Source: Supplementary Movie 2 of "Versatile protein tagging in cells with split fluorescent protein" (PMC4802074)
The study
The authors test a split GFP as a small protein tag in living cells. A short piece (GFP11) is fused to the protein of interest, and the rest (GFP1-10), non-fluorescent by itself, is expressed separately; the two pieces join to form a fluorescent GFP. GFP11 can also be repeated in tandem, so that one protein can carry several GFPs.

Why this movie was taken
It compares three ways of labelling β-tubulin, the microtubule protein, in live Drosophila S2 cells. Left: full-length GFP fused to β-tubulin. Middle: a single GFP11 tag. Right: seven GFP11 tags in tandem, imaged with one-seventh of the excitation laser power. The GFP11 cells also express GFP1-10. Grey signal is GFP fluorescence in all panels, by spinning disk confocal. Printed clock: 0 to 399 s over 301 frames, about 1.33 s per frame; the caption instead says an image every 400 ms, and the mismatch is unexplained. No scale bar is shown in the frames.

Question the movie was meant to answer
How does the fluorescence of each label behave over repeated imaging, and do the three labels differ?

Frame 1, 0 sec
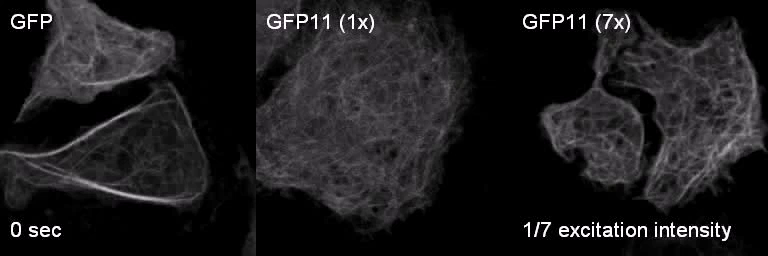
These Drosophila S2 cells are building their microtubule cytoskeleton partly from tagged tubulin. α/β-tubulin dimers assemble into hollow polymers whose ends normally switch between growth and shrinkage, exchanging subunits with a soluble cytoplasmic pool; in S2 interphase, other work shows that arrays form largely without a dominant centrosome. Tagged β-tubulin reports both polymer and free dimer. With GFP11, a tag fluoresces only after binding GFP1-10 and maturing, so seven copies could put up to seven fluorophores on one tubulin.

All three labels enter filaments at the start, so neither split tag prevents incorporation. In the full-length GFP panel, one cell packs microtubules into thick bundles along its edges that converge into a narrow process, while its neighbour has more diffuse signal, probably from free tubulin or greater cell thickness. The 1x cell holds a dense, crisscrossing meshwork; the 7x cells show a clear network with bundles near some margins. The 7x network is comparably visible at one-seventh the laser power, as expected if several GFPs light each tubulin, although expression and display scaling could contribute.

Repeated excitation will now test photobleaching: gentler light should destroy each GFP more slowly, preserving the 7x signal longer. One frame cannot yet show this.

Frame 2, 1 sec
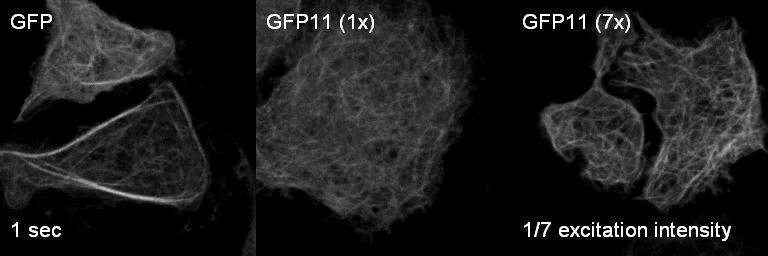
The microtubule arrays hold their arrangement over this first second in all three labels. The full-length GFP cell keeps its thick edge bundles converging on the process, and the 1x meshwork and 7x network keep the same overall layout. That is expected: in interphase S2 cells, growing ends tracked with EB1 advance about 10 to 13 µm per minute (PMC4583408), so an end would move only about 0.2 to 0.3 µm in this time, close to what the microscope resolves. Motors can also slide or bend whole microtubules, but no clear displacement stands out here.

Fine filaments look crisper in all panels, which is probably a change in video compression, so it should not be read as new polymer assembling. No label shows a clear loss of GFP signal either. So little light exposure has accumulated that this says only that bleaching is not abrupt, and the three labels cannot yet be ranked.

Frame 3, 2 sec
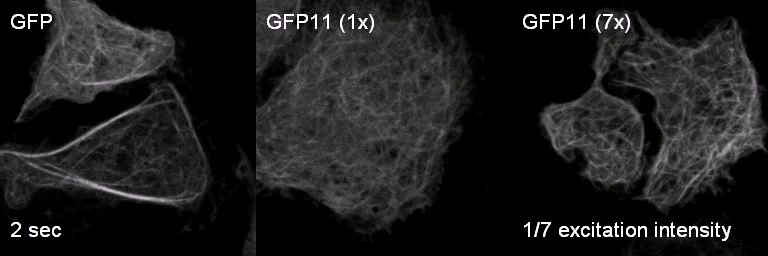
The microtubule arrays again hold still in all three labels, and no microtubule clearly grows, shrinks or slides over this second. In the full-length GFP cell, the two thick edge bundles keep their curvature and still converge on the process, and the finer filaments that splay between them meet the lower bundle at the same places. Bundles this thick probably contain many microtubules side by side, so exchange at a single end would hardly alter their outline or brightness. Turnover would be easier to see in isolated thin filaments, but those show no change beyond frame-to-frame flicker.

Tubulin fluorescence also shows no clear decline in any panel. Small differences in fine-filament contrast are no larger than the noise, so any bleaching so far is too slight to see, and the three labels still cannot be ranked.

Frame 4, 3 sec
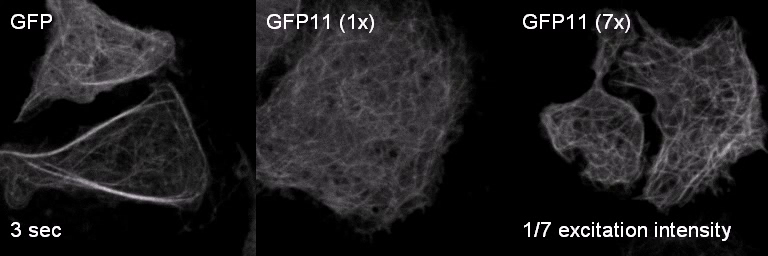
The microtubule arrays show no resolvable remodelling over this second in any of the three labels. In the full-length GFP cell, both edge bundles keep their curvature and the paired strands feeding the lower bundle still merge at the same point, so the bundles are not visibly sliding or buckling. A fine, curved filament that joins the lower bundle from the cell interior looks a little more distinct, but it follows a path already faintly present. A slight change in focus or image noise explains this as well as new tubulin addition would, so it does not count as growth. The rounded lobe beside the process also keeps its outline.

Tubulin signal shows no loss beyond flicker in the full-length, 1x or 7x cells. Three seconds of imaging therefore still cannot separate the labels by photostability; a gradual bleaching difference would need a longer exposure to emerge.

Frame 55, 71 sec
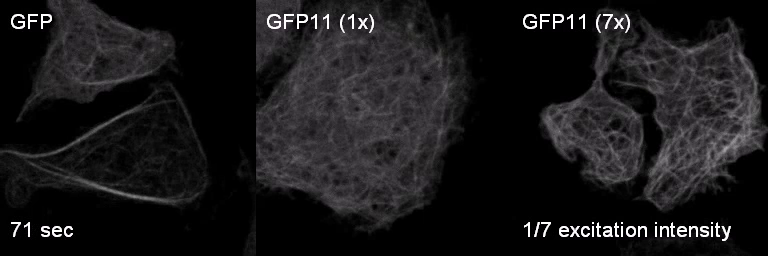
Photobleaching now separates full-length GFP from the two split labels. Over 68 s, full-length GFP-tubulin has lost roughly 40% of its displayed signal in both the thick bundles and the diffuse neighbouring cell, yet the bundles keep their course and stay sharp. Depolymerization should instead shift signal from filaments into the soluble pool, and defocus should blur the bundles, so light-driven destruction of GFP chromophores fits best. Subunit exchange cannot restore the signal if the free dimers are bleaching too. The 1x and 7x cells have each lost only about 3 to 6%, so they cannot yet be ranked against each other, and the gain from gentler excitation is not yet visible.

The split-label microtubules are remodelling. In the 7x cells fine filaments cross in new patterns, and a rounded gap has opened in the smaller cell near the margin facing its neighbour; the 1x meshwork has also rearranged, around rounded dark areas that were present from the start. Growth, shrinkage and motor-driven sliding or bending could all contribute. The full-length GFP cells differ: even the fine filaments of the diffuse cell keep almost the same pattern. That quiet state may belong to these cells or follow from stronger light on this label.

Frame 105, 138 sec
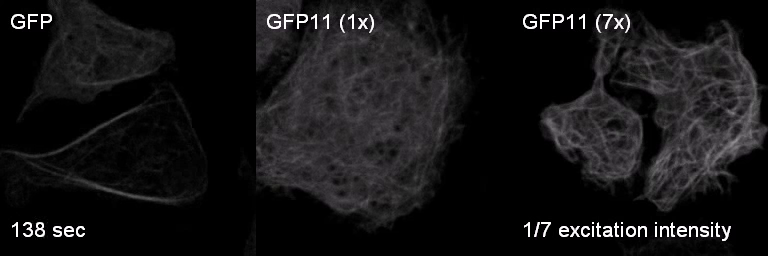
Photobleaching continues to deplete full-length GFP-tubulin, now below 40% of its starting signal even in the brightest bundles. Both cells are dimmer again, and the fine interior filaments of the process-bearing cell have nearly sunk into the background. Its edge bundles keep their course and remain visible, probably because many microtubules side by side still pool enough surviving fluorophores. Losing sight of the thin filaments therefore need not mean they depolymerized.

The 1x and 7x signals have both fallen, by a similar 15 to 18%. Similar loss at one-seventh the laser power means that lower excitation has not yet given 7x a visible advantage, although thickness, focus and expression differ between these cells. Why 1x outlasts full-length GFP so clearly is also open, if those two received equal light; the fluorophore variant might matter.

The 7x microtubules have rearranged into a network that looks coarser in places, with wider gaps, notably the rounded one in the smaller cell. Lateral bundling, sliding or turnover could do this. Rounded dark areas in the 1x cell stand out more clearly but sit almost where they were at the start. They are probably organelles or vesicles that exclude tubulin, and their early presence argues against light stress as their origin.

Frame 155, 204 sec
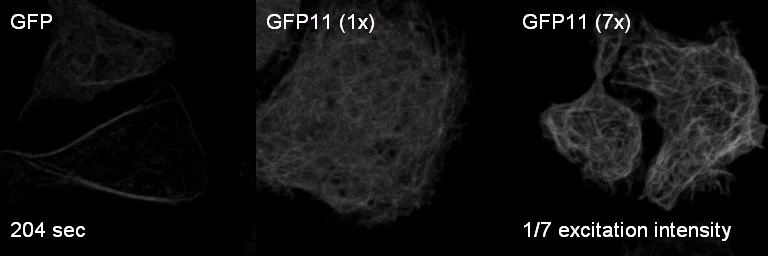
The two split labels now begin to separate. The 1x tubulin signal has fallen to about 70% of its start across the whole meshwork while filaments still fill the cell to its margins, so loss of chromophores fits better than loss of polymer. The 7x signal has also dropped, by about a fifth, so one-seventh excitation slows the loss without preventing it. Full-length GFP-tubulin dims further, leaving the edge bundles of the process-bearing cell as its main visible microtubules.

The 7x microtubules keep rearranging. In the smaller cell, curved filaments now cross the space that was open, so the coarsening I noted earlier was not a lasting trend. In the larger cell a straight strand has appeared in the lobe facing its neighbour, and filaments arch around a broad rounded region that thinner filaments cross, possibly the nucleus. Motor-driven sliding and bending, growth into the gaps, or filaments shifting into the focal plane could each contribute.

In the 1x cell, the cluster of rounded dark areas and a second group nearer the cell margin both persist at nearly the same positions, with filaments passing between them. Persistence supports tubulin-excluding organelles or vesicles; smaller gaps that come and go are probably spaces in the moving meshwork.

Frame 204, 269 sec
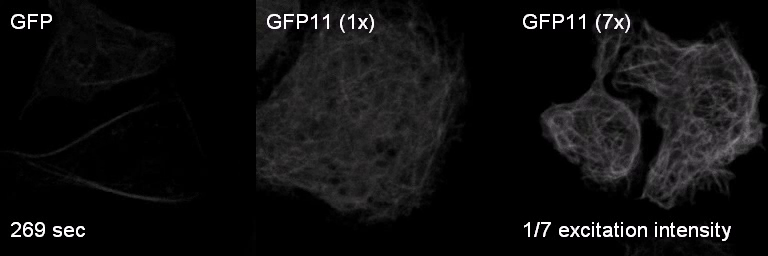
Full-length GFP-tubulin keeps bleaching, and little beyond the two edge bundles now marks microtubules in the process-bearing cell; the thin filaments along its broad end are nearly lost. The surviving bundles hold their curvature, so their polymer is evidently still in place. The 1x meshwork dims further, to about 60% of its start, while still filling its cell. The 7x signal barely falls in this interval, in both cells at once. Because bleaching at constant light should not pause, a small shift in focus or illumination probably contributes to the 7x curve.

The 7x microtubules remain mobile. In the smaller cell, filaments gather in a tangle beside a sparser zone, while a smooth bundle still curves along the margin facing its neighbour, where one has run since the start. In the larger cell, the straight strand in the lobe facing its neighbour has become longer and reaches toward the lobe's edge. Motor-driven sliding or growth along the strand could extend it, and focal shifts are not excluded.

The dark areas in the 1x cell have barely moved in 65 s while the filaments around them rearranged, suggesting tethered or confined organelles rather than actively transported vesicles.

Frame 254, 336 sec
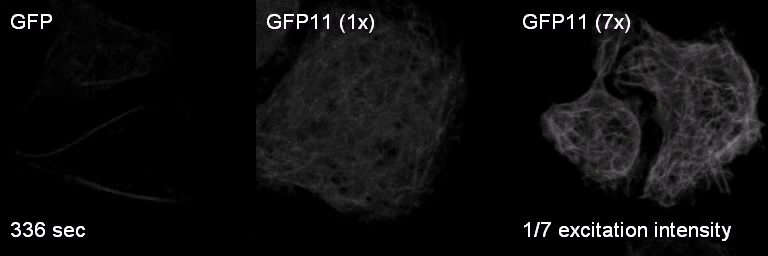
The 1x tubulin signal has now fallen to about half its start while its meshwork still fills the cell, whereas 7x tubulin keeps about three quarters and remains by far the brightest. The 7x loss in this interval is only a few percent, so the split labels keep diverging as expected if lower excitation spares each GFP. In the full-length GFP cell, the edge bundles keep their course but look shorter, with their far ends and the lower bundle's link to the process nearly lost. Those stretches were the dimmest from the start, so they should fall below the display's black level first; the apparent shortening needs no loss of polymer.

The 7x microtubules remain mobile. The straight strand in the larger cell's lobe is dimmer and its inner part has faded, but it still lies along nearly the same line. The smaller cell's interior has opened wider gaps among curved filaments, while its smooth margin bundle persists. Sliding and bending could explain this, as could turnover. In the 1x cell, the clustered dark areas again hold position, strengthening the case for confined organelles.

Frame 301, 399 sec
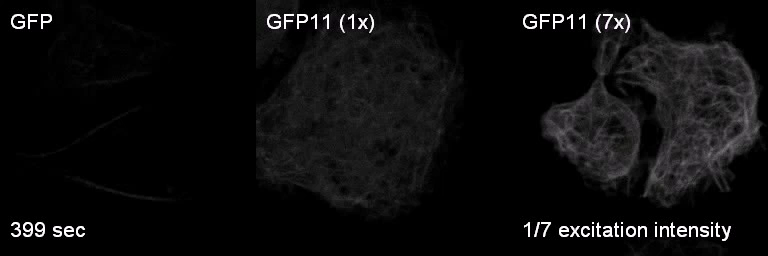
Bleaching has nearly exhausted full-length GFP-tubulin by the end of the movie: even its brightest bundles keep less than 10% of their displayed signal. The 1x signal is at about 40% of its start, and 7x tubulin, at about 70%, still reveals individual strands. The ranking fits lower excitation sparing each GFP while several copies per tubulin keep the image usable. It does not show that split GFP is inherently more photostable, since one or two cells per label and display brightness are not a controlled measurement.

In the process-bearing cell, both edge bundles still lie on the course they had at the start, and the brighter stretches have not shortened since 336 s. The 1x meshwork still fills its cell and its clustered dark areas hold position; compression removes some fine detail in this last frame, so blurred filaments there are not evidence of depolymerization.

The 7x microtubules are still rearranging after 399 s: in the smaller cell, strands now converge differently across the interior while the smooth margin bundle persists, fainter. The larger cell's pointed upper corner, which still trailed a filament at 336 s, is now rounded. Imaging has therefore not arrested this network, although its pattern changes somewhat less per minute than at the start.

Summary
Microtubules in these S2 cells are polymers of α/β-tubulin that can change by subunit exchange, sliding and bending, and all three labels mark them from 0 s. From 0 to 3 s, neither arrangement nor fluorescence changed resolvably. By 71 s, full-length GFP-tubulin had lost about 40% of its signal in bundles and diffuse cytoplasm, and by roughly 95 s half, while its bundles kept their course, which fits chromophore bleaching rather than depolymerization. The kymograph, through one full-length GFP cell, shows bright bands fading almost in place. By 269 s, little beyond bundles remained, and these were below 10% by 399 s. The 1x and 7x signals fell together at first, each by 15 to 18% at 138 s. They then separated: 1x declined steadily to about 70% at 204 s, 50% at about 340 s and 40% at 399 s, while its meshwork still filled the cell. The 7x signal reached about 80% at 204 s, nearly levelled off until about 336 s, and ended near 70% with individual strands visible. The 7x and 1x networks rearranged throughout, whereas both full-length GFP cells kept nearly the same filament pattern. Sliding, bending, turnover and focal shifts remain unseparated.

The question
The three labels differ: full-length GFP fades most, 1x less and 7x least. The full-length GFP difference is plain by 71 s, but 1x and 7x separate clearly only by 204 s. The movie answers clearly for these displayed cells but only partly as a comparison of labels. Seven copies at one-seventh the light should give similar emission per tubulin while each GFP bleaches more slowly, and the later 7x advantage fits that. Their similar loss up to 138 s fits less well with a sevenfold lower bleaching rate, and the plateau in both 7x cells together suggests that focus or illumination also shaped the 7x curve. Copy number and laser power change together, so the movie does not show greater intrinsic photostability. The 1x advantage over full-length GFP remains unexplained. Display scaling, a black level that hides weak signal, few cells and the conflicting frame intervals prevent trustworthy bleaching rates.

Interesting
First, the full-length GFP cells keep nearly the same filament pattern, in thin filaments as well as bundles, already in the first 71 s when signal is ample, while 1x and 7x filaments reorganize. Bleaching of thin filaments therefore cannot explain the contrast. The cells may differ in state, full-length GFP or its expression level may stabilize microtubules, or light may reduce motility. Light alone is a weak explanation if 1x received the same dose. The difference is clear, the cause uncertain. Imaging matched cells of each label at several laser powers, with EB1 marking growing ends, would test this.

Second, the larger 7x cell's pointed upper corner withdraws and rounds off by 399 s. Microtubules may be bending with a retracting cortex, or ceasing to push it; in S2 cells, kinesin-1 slides microtubules against each other (PMC7021487). I am fairly sure of the shape change, not of its driver. Membrane and actin markers, with kinesin-1 depletion or actin disruption, could separate these.

Third, clustered dark areas in the 1x cell hold position from the first frames to 399 s while surrounding filaments shift. They are probably tubulin-excluding organelles, confined or tethered; their persistence is clear, their identity unknown. Being there from the start, they were not created by this imaging. Lysosome, lipid-droplet and mitochondrial markers could identify them.

